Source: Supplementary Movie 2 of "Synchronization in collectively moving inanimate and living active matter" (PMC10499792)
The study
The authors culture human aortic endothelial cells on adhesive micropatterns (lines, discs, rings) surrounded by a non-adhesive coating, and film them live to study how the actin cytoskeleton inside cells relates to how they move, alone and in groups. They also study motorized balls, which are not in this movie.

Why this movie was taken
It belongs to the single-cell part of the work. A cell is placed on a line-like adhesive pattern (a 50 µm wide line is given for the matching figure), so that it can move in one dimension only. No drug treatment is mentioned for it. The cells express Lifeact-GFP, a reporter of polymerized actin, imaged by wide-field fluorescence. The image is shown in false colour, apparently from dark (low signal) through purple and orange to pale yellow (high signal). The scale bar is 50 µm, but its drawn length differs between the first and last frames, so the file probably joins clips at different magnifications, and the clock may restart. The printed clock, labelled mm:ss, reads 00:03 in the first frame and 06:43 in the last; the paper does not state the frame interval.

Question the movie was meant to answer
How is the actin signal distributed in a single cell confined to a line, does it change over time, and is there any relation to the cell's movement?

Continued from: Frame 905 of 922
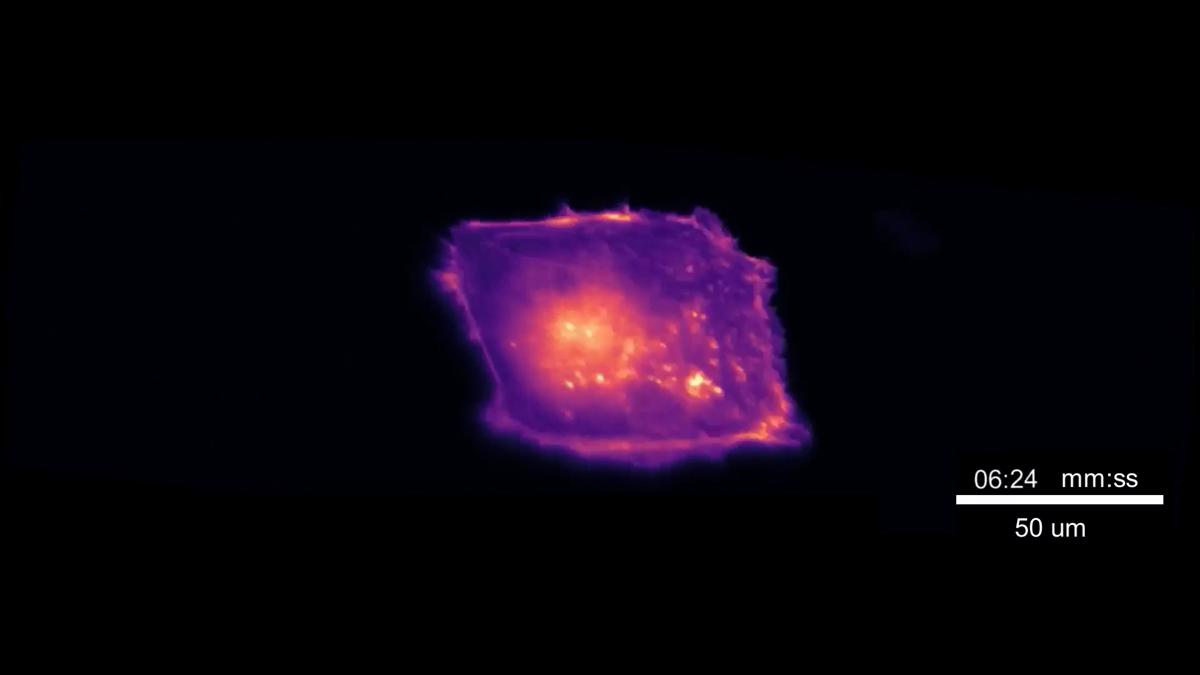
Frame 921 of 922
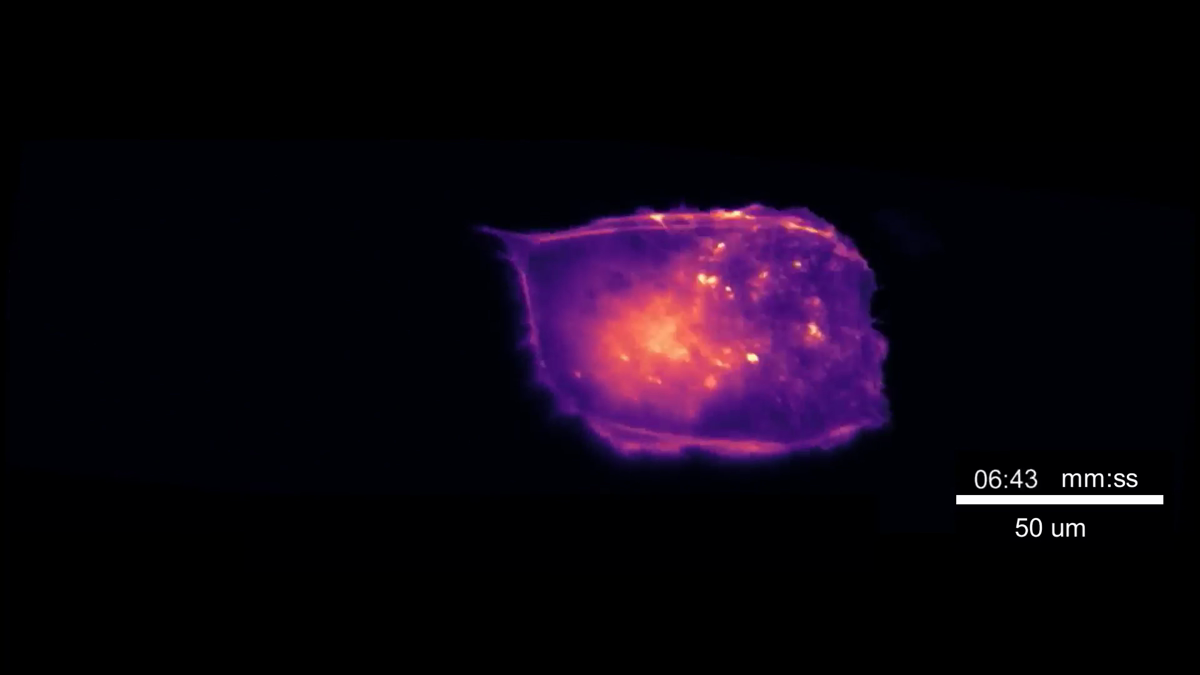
The second cell keeps its reversed polarity to the end, at close to 1 µm per clock unit: its thick body moves about 18 µm and its front 18–28 µm, fastest before 06:30 as the actin-rimmed edge pushes out. The rear briefly competes at 06:30, forming a short prong as one corner withdraws about 12 µm. The prong is then drawn in, leaving a thin tether by 06:43, probably as contraction breaks adhesions.

New actin keeps starting in separate places. A beaded band about 20 µm long appears on the rear side of the body at 06:34; it has gone by 06:39, when the nearby flank is bright and ragged, so this wave may have reached the membrane sideways. An intense spot about 5 µm wide in the front half at 06:39 is followed by scattered clusters by 06:43, fitting nucleation and outward spread.

Across both cells, actin assembly is uneven, transient and often precedes local protrusion, but net direction probably also depends on which end's adhesions yield. The cell labelled high frequency is the faster and steadier one, covering about 20 µm in a typical 30 clock units against 11 µm for the first, with far fewer turns. That agrees with the reported link between nucleation frequency and speed (PMC10643615), though two cells cannot establish it.

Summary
Two endothelial cells on adhesive stripes moved while Lifeact-labelled actin waves crossed them at about 3–4 µm per clock unit. Arcs and bands often started at a spot, swept through the cell and pushed membrane out where they arrived. Straight bundles persisted along attached flanks and, with actomyosin tension, probably pulled on adhesions until one end gave way. The first cell, labelled "low nucleation frequency", crawled one way until about 01:30, then swung back and forth, abruptly collapsing its original front near 03:08, 04:05 and 05:27. The second, larger cell, labelled "high nucleation frequency", migrated with its broad end leading until about 02:24. Its rear then competed, until a wave left that end and crossed the cell to the original front by 03:34; the rear was pulled in by 04:34. Waves repeated at the old rear preceded a full reversal by 06:06, which held to 06:43. Speeds suggest that the printed mm:ss clock really reads hours and minutes.

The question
Largely answered for distribution, partly for movement. Actin is uneven and changing: a compact body (frame 123) gives way to arcs (frame 323), and the second cell shows a rimmed front (frame 673) and later scattered clusters (frame 921). In the first cell, the more local actin an end holds, the more it tends to advance over the next few clock units (correlation about 0.4–0.6, well above chance). In all 11 of its withdrawals of 9 µm or more, the yielding end had less local actin than the other just before. In the second cell the link is weaker and one end may withdraw despite its patches. The second cell was faster (about 0.66 against 0.36 µm per clock unit) and turned less often, in line with reported faster migration at higher nucleation frequency (PMC10643615). Still, these are two cells without perturbation, so cause cannot be shown. My own counts of new bright spots did not clearly separate the two: the order depended on threshold and on correcting for cell size.

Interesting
First, an end collapses after its actin has faded, not simply because it is pulled. In other cells, integrins engage the matrix behind ventral actin waves (PMC3206032), so a passing wave may renew an end's grip. I am fairly sure of the order in the first cell, unsure of the mechanism. Paxillin imaging with traction force measurement, and myosin or Arp2/3 inhibition, would test it.

Second, the cell's total Lifeact signal varies by only about 7% in the first cell and 2% in the second, while mean brightness rises as spread area falls. The bright body after a collapse is therefore mostly thickness; waves move filaments around and do not visibly change the total. A volume marker would confirm this.

Third, where waves start may matter for direction, and how often for speed. The second cell kept a direction while waves recurred in one half and reversed when they recurred in the other. This is tentative; mapping nucleation sites in many cells, or triggering Rac at one end with light, could test it.

